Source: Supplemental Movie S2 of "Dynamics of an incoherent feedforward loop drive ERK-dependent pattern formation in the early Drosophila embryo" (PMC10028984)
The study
The authors use blue light to activate Ras/ERK signalling in living, pre-gastrulation Drosophila embryos (OptoSOS) and film transcription of target genes. Two of these are tailless (tll) and huckebein (hkb), regulators of brachyenteron.

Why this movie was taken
It compares two genes at two light doses; low is 8-fold dimmer than high. Light was given from nuclear cycle 10 (NC10) to a ventral region away from the poles. Endogenous tll or hkb carries MS2 loops; MCP-mCherry binds the nascent RNA, so a bright spot in a nucleus marks active transcription. Red-tagged OptoSOS, which moves to membranes in light, appears in the same channel, shown in grey. Four clips play in sequence: tll high, tll low, hkb high, hkb low; a title card opens the file. Frames are labelled by cycle (NC10-14). The clock gives time since light began and should restart with each clip. Images were taken every 30 s as z-projections. Scale bar 10 µm.

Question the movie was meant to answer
When, and in how many nuclei, do transcription spots appear for each gene at each light dose?

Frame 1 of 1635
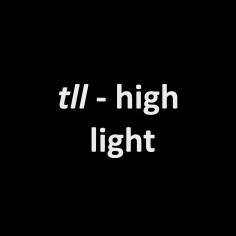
The system is the early *Drosophila* embryo, a syncytium in which nuclei share one cytoplasm and divide nearly in step beneath the plasma membrane, until membranes enclose them in NC14. In normal embryos, the receptor Torso activates Ras and ERK only at the two poles. There, ERK relieves repression by Capicua, allowing *tll* and *hkb* to be transcribed; *tll* usually extends further from the pole, which suggests that it needs less signal.

Here blue light takes Torso's place. OptoSOS is recruited to the membrane, where SOS loads Ras with GTP and starts the Raf–MEK–ERK cascade in ventral nuclei that would normally receive little terminal signal. MCP-mCherry gathers on MS2 loops in nascent RNA, so each spot reports polymerases at work on the endogenous gene. Short interphases limit this output, because mitosis halts transcription and each new cycle must restart it. The experiment asks how dose and time in light determine when each gene switches on, and in what share of nuclei.

No embryo is visible yet: the title card announces only *tll* at high light. The state of the nuclei, OptoSOS and transcription therefore can't be judged, and there is no baseline here for *tll* activity before light.

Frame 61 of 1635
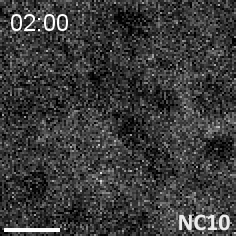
Two minutes into high light, the embryo is in NC10 and *tll* shows no detectable transcription. The single-pixel flecks change between time points and none forms a compact spot within a recognisable nucleus, so MCP-mCherry isn't visibly gathering on nascent RNA.

This delay is expected even if signalling has already begun. In other work, light recruits OptoSOS within about a minute and ERK becomes active within minutes. Capicua repression must then lift, and polymerases must transcribe enough MS2 loops to rise above the background. An NC10 interphase lasts only a few minutes, so mitosis may arrive before that sequence finishes. Weak activity hidden in the noise remains possible.

The diffuse signal probably comes from unbound MCP-mCherry and OptoSOS in the shared cytoplasm. Its darker patches, a few micrometres across, could be nuclei or yolk and lipid that exclude these proteins. No membrane enrichment is clear, so OptoSOS recruitment can't be confirmed.

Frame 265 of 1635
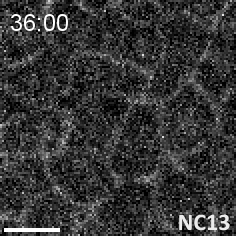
High light switches *tll* on by NC11, and the gene restarts after each division, in more nuclei each time. At 9:30 about four NC11 nuclei hold compact spots, MCP-mCherry on nascent *tll* RNA. A few outlast nuclear exclusion at 10:00–10:30 as mitosis begins, then vanish. Between 17:00 and 19:00 about half of the eight or so NC12 nuclei hold spots, two of them for around two minutes. In NC13 about a dozen spots can be followed across successive time points from 26:30 to 33:00, mostly for one or two minutes. Capicua repression has therefore probably lifted in many nuclei, each firing in short bursts.

From 33:00 to 34:00 exclusion fails across the field from one side to the other, as in a mitotic wave, and the last spots fade. By 36:00 a network of thin lines remains, probably OptoSOS on the furrows between dividing nuclei.

A small dark patch persists at 10:30–12:00, when no nuclei are visible, so the similar NC10 patches were probably yolk or lipid.

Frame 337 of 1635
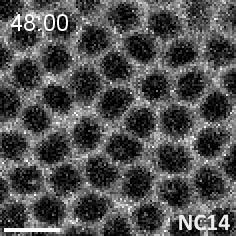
The embryo completes its thirteenth division and restarts *tll* in a small share of NC14 nuclei, then loses it within minutes. The thin furrow network of 36:00 persists at 38:00, then largely disappears by 40:00 as small dark nuclei re-form. This supports mitosis over a shift in imaging layer: metaphase furrows separate neighbouring spindles, then usually regress as daughter nuclei form.

From 40:30 to 43:00 at least five spots among roughly 45 nuclei can be followed for one to two minutes, probably nascent *tll* RNA. Mitosis clears unfinished transcripts, so ERK output was still high enough to let the gene start afresh almost as soon as daughter nuclei formed. After 43:00 no spot persists, although the nuclei keep enlarging and excluding MCP-mCherry and OptoSOS more sharply to 48:00, their cytoplasm brightening in broad bands between them.

No mitosis explains this loss. A returning repressor, falling ERK output or loss of an early activator could; weak bursts below the noise could also be missed.

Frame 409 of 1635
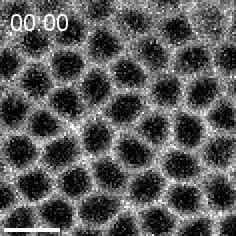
The embryo stays in NC14 interphase and *tll*, which stopped firing about three minutes into the cycle, stays off. The same nuclei can be followed up to 58:00 and into the current view, so 00:00 is the clock rolling over at one hour, not the *tll* low-light clip starting.

About twenty minutes into NC14, no nucleus holds a compact spot from one time point to the next. Mitosis isn't interrupting transcription now, and elongation should need only minutes, so a short interphase can't be the limit. These nuclei descend from ones that did fire, so the gene has been shut down or initiation has become very rare, through Capicua, another ventral repressor or weakened ERK output; brief bursts or signals below the noise could still be missed.

Nuclei become somewhat darker against better-defined bright borders, consistent with nuclear exclusion of MCP-mCherry and OptoSOS. Cellularisation normally draws membranes down between nuclei at this stage, so some border signal may be membrane-bound OptoSOS, but cytoplasm would look similar here.

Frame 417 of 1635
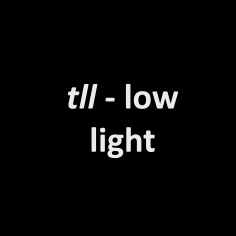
The experiment now moves to a second embryo, which will receive low light with the same *tll* reporter. The title card shows no tissue, so nothing can be said yet about its nuclei, OptoSOS or transcription. Its arrival confirms that 00:00 closed the high-light clip at about one hour. That embryo ended as a silent NC14 array, after *tll* had fired from NC11 to the first minutes of NC14, most widely in NC13.

Light eight times dimmer should hold less SOS at the membrane and so load less Ras with GTP, although the cascade need not pass that drop to ERK in proportion. If *tll* depends closely on ERK dose, spots should start in a later cycle or in fewer nuclei here. A similar onset and share of nuclei would suggest that even dim light gives enough ERK output to lift repression from *tll*, as expected of the more sensitive gene. One embryo per dose can't separate these firmly from embryo-to-embryo variation.

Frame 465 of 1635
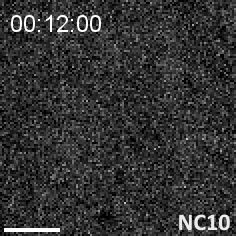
The second embryo is in NC10 and shows no detectable *tll* transcription under low light. The bright flecks are one or two pixels wide, scattered at noise level, and none sits as a compact spot inside a recognisable nucleus. A few faint dark patches could be nuclei or yolk that exclude MCP-mCherry and OptoSOS, but they're too weak to count or to score for activity. No membrane line stands out, so OptoSOS recruitment can't be judged either.

The clock reads 12:00 this soon after the title, whereas the first embryo was in NC10 at 2:00. An NC10 lasting that long would be unusual, since in other work the cycle takes roughly eight to ten minutes. This clip probably joins a recording already running, or carries a clock offset, so nuclear cycle is the safer basis for comparing doses. Silence here matches high light at this stage and reveals no dose effect yet.

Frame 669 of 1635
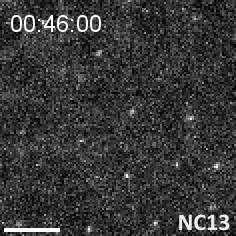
Low light also switches *tll* on early and keeps it bursting through successive interphases. From 16:30 one nucleus holds a strong spot for about two and a half minutes, and by 18:30 about five are lit. From 26:00 to 29:00 spots appear in several of about eleven nuclei. From 37:30 to 45:30, when about nineteen nuclei are in view, many spots come and go, mostly lasting one to two minutes: MCP-mCherry on nascent RNA in short bursts, with Capicua repression probably lifted in much of the field.

Spots often outlast nuclear exclusion at mitotic entry, at 18:30, at 29:30 and now at 46:00, where about eight remain. They sat inside intact nuclei at 45:30, so they are probably *tll* loci with transcripts not yet released, rather than aggregates.

Only two divisions finish here, and the label steps from NC12 to NC13 at 39:30 with the same nuclei in place. Counting back by nuclear density, those labelled NC10 at 17:30 are probably NC11. On that count *tll* starts in the same cycle as under high light, about eight minutes later on the clock.

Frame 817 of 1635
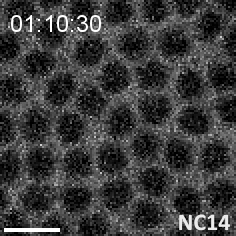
The embryo completes its thirteenth division, restarts *tll* widely in new NC14 nuclei, then loses it. The spots left at 46:00 fade by 47:00, within about a minute of nuclear exclusion failing, which favours nascent *tll* RNA over stable aggregates. Nuclei re-form from about 53:00, and the first spots return at 54:00, while the label still reads NC13.

At 55:30–56:30 about ten spots can be followed from one time point to the next among roughly forty nuclei, and over twenty separate runs of signal occur by 59:00, the longest near four minutes. Initiation therefore resumed within a minute or two, in perhaps a quarter or more of nuclei. Runs then thin out; the last weak one ends at 1:02:30, and to 1:10:30 none holds a convincing spot while the nuclei enlarge and exclude MCP-mCherry and OptoSOS more sharply.

No mitosis explains this second loss. Returning repression, feedback lowering ERK output or loss of an early activator could. The high-light embryo also lost *tll* early in NC14, so the shutdown probably doesn't depend on dose, and low light is not visibly weaker for *tll*.

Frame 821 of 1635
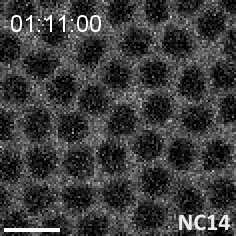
The NC14 nuclei did not visibly change over these 30 seconds, and *tll* still shows no convincing transcription under low light. The same nuclei keep their positions and sizes and go on excluding MCP-mCherry and OptoSOS. One nucleus holds a speck one or two pixels wide, but it was absent at 1:10:30 and similar flecks lie in the cytoplasm, so it can't be counted as nascent RNA.

Thirty seconds is too short to show renewed or lost activity, since a gene that has just fired needs longer to build a bright MS2 signal. Still, this is another silent time point about eighteen minutes after the nuclei began to re-form. It fits *tll* remaining off after its burst of activity at 54:00–59:00. Whether ERK output has fallen or a repressor has taken over can't be told from MS2 signal alone.

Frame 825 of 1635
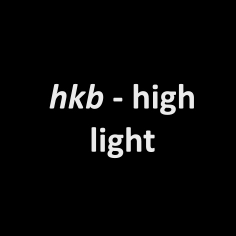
The experiment now turns to *hkb* under high light, in a third embryo, but the title card shows no tissue, so its nuclei, OptoSOS and transcription can't yet be judged. The second embryo's clip ended at 1:11:00 in NC14 interphase with *tll* undetectable, so no later recovery of *tll* under low light can be assessed.

In normal embryos *hkb* occupies a narrower polar domain than *tll* and needs more ERK activity (PMC13252119). On that basis *hkb* should start later or in fewer nuclei than *tll* at the same dose. Under high light *tll* was already firing in NC11, before 10:00, which is the mark to compare. An equally early, widespread *hkb* response would show that this light exceeds both thresholds. Differences in MS2 placement and between embryos would still limit the comparison.

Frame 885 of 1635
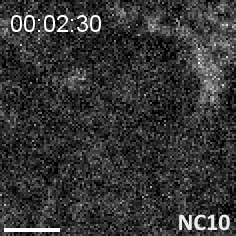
The third embryo is in NC10 and shows no detectable *hkb* transcription after 2.5 minutes of high light. Its bright flecks are only one or two pixels wide and none forms a compact spot inside a recognisable nucleus. Silence is expected this early, as the cascade, derepression and elongation all take time, so it says nothing yet about how *hkb* compares with *tll*.

The cortex itself is reorganising. At 0:30 three vague dark areas, roughly 7 µm across and widely spaced, are probably NC10 nuclei excluding MCP-mCherry and OptoSOS. By 2:30 those areas are no longer distinct, and a broad curved band has brightened along one side, with a fainter patch elsewhere. Both are far too large and diffuse to be nascent RNA. The timing fits OptoSOS gathering on cortical membrane under light, but cytoplasm flowing between nuclei, entry into mitosis or a shifted imaging layer could look similar.

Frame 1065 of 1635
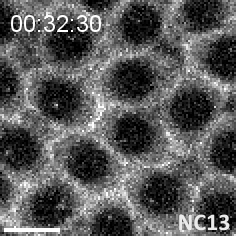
The embryo runs through three divisions into NC13, and *hkb* transcription starts in NC12. From 17:30 to 20:00 about five of the eight or nine NC12 nuclei in view hold a compact spot for at least two time points, MCP-mCherry on nascent *hkb* RNA. Only faint candidates appear in NC11, when *tll* under the same light already gave clear spots, so *hkb* probably needs longer or stronger ERK output to escape Capicua. Spots linger in some nuclei just after exclusion fails at 19:30–20:00, then vanish with mitosis.

In NC13 spots return from 27:00, and from 28:00 about eight can be followed among roughly seventeen nuclei. Two or three persist for three to five minutes, a more sustained output than single brief bursts.

Nuclear contrast is lost at about 9:30 and 19:30, then returns in denser arrays, as expected of mitosis. The NC11 nuclei present by 7:00 make mitotic entry the likelier reading of the loss at about 2:00. Thin lines separate intact NC12 nuclei at 17:30 and form a furrow network by 20:30; they probably carry membrane-bound OptoSOS, but recruitment cannot be measured without a dark baseline.

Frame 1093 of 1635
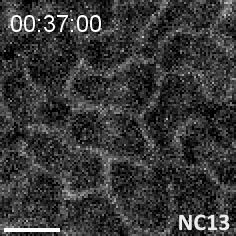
The nuclei enter the thirteenth mitosis as a wave, and *hkb* transcription is cut off with it. All nuclei still exclude MCP-mCherry and OptoSOS at 33:00. By 34:00 the exclusion has failed on one side of the field but persists on the other, and by 34:30 one clearly dark nucleus remains. This sweep fits envelopes becoming permeable in sequence, probably as Cdk1 activation spreads through the shared cytoplasm; a focal shift would explain it less well.

The clearest spot at 32:30 is already undetectable at 33:00, before its nucleus loses exclusion, so that burst ended or fell into noise. The last dark nucleus holds a bright compact spot at 34:30, probably *hkb* still being transcribed just before breakdown; by 35:30 no convincing spot survives.

Furrows, probably carrying OptoSOS, outline elongated compartments around the dividing nuclei. By 37:00 they fade and small darker patches appear in some, possibly early daughter nuclei. *hkb* must now restart in NC14.

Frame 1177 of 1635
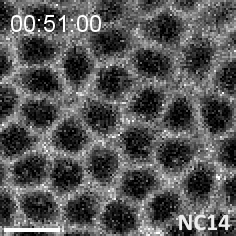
The embryo finishes its thirteenth division, rebuilds NC14 nuclei and restarts *hkb* in a minority of them for about nine minutes. At 39:30 the furrows enclose broad compartments with no distinct nuclei, so the small dark patches at 37:00 were probably not daughter nuclei yet. By 41:00 small round nuclei exclude MCP-mCherry and OptoSOS on one side of the field while the other lags, consistent with mitotic exit also passing as a wave. Nuclei fill the field by 43:00, then enlarge and pack more closely.

The first *hkb* spot returns at 41:00, almost as soon as its nucleus forms. About a dozen spots can then be followed among some forty nuclei, most for one to three minutes, with the most at once near 45:00. Initiation thus resumes quickly but not in every nucleus. Spots thin out after 49:30 and none is convincing at 51:00, without any mitosis to explain it, so a returning repressor or falling ERK output is more likely.

The brighter borders probably combine cytoplasm squeezed between growing nuclei with OptoSOS on membranes; a shifted imaging layer could contribute.

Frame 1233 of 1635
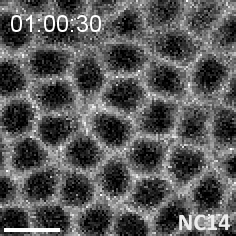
The embryo stays in NC14 interphase and *hkb* shows no convincing transcription. The same nuclei keep their neighbours while the whole array shifts about 2 µm, probably through embryo drift or cortical flow. None holds a compact spot that stands out from the scattered bright pixels, which change between time points.

The nuclei have now had about nineteen minutes since they began re-forming, so neither mitosis nor elongation time readily explains the silence. Both *tll* embryos were likewise silent late in their clips, which hints at a shared limit: Capicua or another repressor holding ventral nuclei off, or weakened ERK output. A detection limit is also possible, since dark nuclei contain little free MCP-mCherry, although the NC13 spots suggest there was enough to report strong transcription then.

Nuclear size and the bright borders change little, so furrow ingrowth during cellularisation can't be followed in this projection.

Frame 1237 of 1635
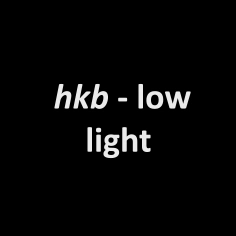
The experiment now passes to a fourth embryo, carrying the *hkb* reporter under low light, but the title card shows no tissue, so its nuclei, OptoSOS and transcription can't yet be judged. The third embryo was last seen at 1:00:30 in NC14 interphase with *hkb* undetectable, after firing in part of its nuclei from NC12 through the first nine or ten minutes of NC14.

Dimmer light should leave less SOS at the membrane and less GTP-loaded Ras. If *hkb* needs strong ERK output to escape repression, as its narrow polar domain suggests, it should start in a later cycle or in fewer nuclei here, and this embryo should be the quietest of the four. High light gave enough persistent *hkb* spots in NC12 and NC13 that silence in those cycles would be informative. Spots from NC12 onward would instead argue that dim light already exceeds what *hkb* needs, or that embryos differ.

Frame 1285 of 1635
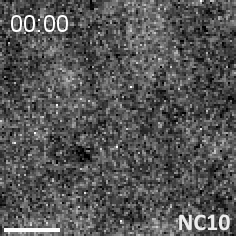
The fourth embryo enters in NC10 just as low light begins, and *hkb* shows no detectable transcription. The bright flecks are one or two pixels wide and scattered evenly, and none sits as a compact spot within a recognisable nucleus. With the clock at 00:00 and the cycle still NC10, this is a true start rather than an hour rollover. Light has had no time to recruit much OptoSOS, activate ERK or lift Capicua repression, so the silence serves as a near-zero starting point for *hkb* and says nothing about dose.

MCP-mCherry and OptoSOS appear diffuse, with broad, faintly brighter areas that are probably cytoplasm. One darker patch, about 3 µm across, is smaller than the probable NC10 nuclei in the third embryo, so a yolk or lipid inclusion or the edge of a nucleus is possible. Nuclei can't be counted, and no membrane enrichment is evident, as expected before recruitment, though noise could hide it.

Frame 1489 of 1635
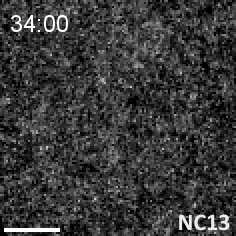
Under low light the fourth embryo completes three divisions into NC13 without detectable *hkb* transcription. NC11 nuclei exist by 5:30, so light probably began near the end of NC10, and mitosis may explain the missing nuclei at 00:00. Nuclear contrast is poor at 17:00, late in NC12, then denser nuclei reappear by 22:30.

The clearest test is 28:30, when about twenty NC13 nuclei sharply exclude MCP-mCherry and OptoSOS, yet none holds a compact spot. High light gave *hkb* a few spots at this stage. Weaker ERK output leaving Capicua repression intact would fit, but brief bursts between these time points could be missed.

By 34:00 nuclear exclusion is gone, probably at mitosis, and the faint smudges are too diffuse to count as nascent RNA. No furrow network appears, unlike in either high-light embryo. Less OptoSOS on the membrane could explain that, as could a different focal layer or mitotic phase.

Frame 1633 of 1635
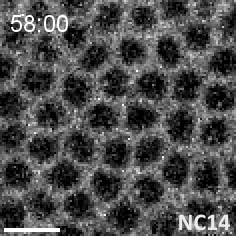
The fourth embryo completes its thirteenth division and only then switches *hkb* on, briefly, in early NC14. Nuclei are undetectable at 34:00 and 38:00, then about forty fill the field by 42:00, roughly twice the NC13 count, which confirms mitosis. No furrow network shows at 38:00, so weak OptoSOS recruitment remains possible, though the signal at that stage is poor overall.

From 40:00 to 46:00 about ten spots can be followed across successive time points, the clearest for three minutes from 41:30, probably MCP-mCherry on nascent *hkb* RNA. After 46:00 only short, weak candidates remain, and from 51:00 to 58:00 there is no convincing spot while the nuclei enlarge, space themselves more evenly and exclude MCP-mCherry and OptoSOS more sharply.

High light started *hkb* in NC12, so dim light delays it by about two cycles, as expected if *hkb* needs strong or long ERK output to escape Capicua. Dose delayed *tll* little by cycle. Once on, both genes shut off within NC14 at either dose, without mitosis, which suggests a shared repressor, waning ERK output or loss of an early activator.

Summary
Blue light recruits OptoSOS to the membrane, where it should activate Ras and ERK, lift Capicua repression and allow ventral nuclei to transcribe *tll* or *hkb*. MCP-mCherry spots report nascent RNA; ERK itself is not seen. All four embryos advanced to NC14, with nuclear exclusion lost at each mitosis and denser arrays re-forming.

With *tll* at high light, spots appeared at 9:30 (NC11), returned in about half of NC12 nuclei and many NC13 nuclei, and fired briefly in NC14 at 40:30–43:00. At low light, *tll* fired from 16:30, in every interphase after that, and most widely in early NC14 (54:00–59:00). That embryo's clock runs about ten minutes late by cycle, and its early labels appear one cycle behind. With *hkb* at high light, spots started in NC12 (17:30), persisted for up to five minutes in NC13 and returned in NC14 (41:00–50:30). With *hkb* at low light, none was convincing before NC14; about ten followed at 40:00–46:00. Transcription stopped at each mitosis and restarted within minutes of daughter nuclei forming. All embryos were silent when last examined in NC14.

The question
*tll* starts first and is little affected by dose: clear spots in NC11 at high light, and at low light in nuclei labelled NC10 but probably NC11 by density. *hkb* starts later and depends on dose: NC12 at high light, early NC14 at low light. At least half of nuclei fired in some cycles (*tll* NC12–13, *hkb* NC12 at high light), but a minority did at any moment in early NC14: about ten of forty for *tll* at low light, and roughly five of forty at once for *hkb* at high light. *hkb* therefore fits a need for stronger or longer ERK signalling. These counts are minimums, because weak spots are lost in noise, and there is one embryo per condition. The study's supplement reports no transcription of these genes in this region without light.

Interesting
1. Spots often outlast nuclear exclusion by up to a minute at mitotic entry (*tll* at 10:00 high light, 18:30, 29:30 and 46:00 low light; *hkb* at 19:30), then vanish. They can be traced back into intact nuclei, so polymerases or unreleased transcripts probably linger on condensing chromosomes. Confidence is moderate. Imaging a histone marker with MS2 every few seconds, with a no-MS2 control, would test this.

2. Both genes shut off within NC14 at both doses, without mitosis; *tll* at high light stopped about three minutes in and *hkb* at high light about nine. In the study's companion movie of high light begun in NC13, *tll* calls also fall to none by about fourteen minutes of NC14, while some *hkb* calls remain. A ventral repressor, falling ERK output or loss of an early activator could explain this. Confidence in the shutdown is fairly high, and in its cause low. An ERK biosensor alongside MS2, and Capicua removal, would separate these.

3. Nuclear exclusion failed progressively across the field at the thirteenth mitosis, clearly in both high-light embryos and in *hkb* at low light, over about a minute or so, probably a mitotic wave. Confidence is fairly high for the wave, but low for its effect on each nucleus's transcription time. A Cdk1 sensor with single-nucleus MS2 tracking would show whether later-dividing nuclei transcribe for longer.

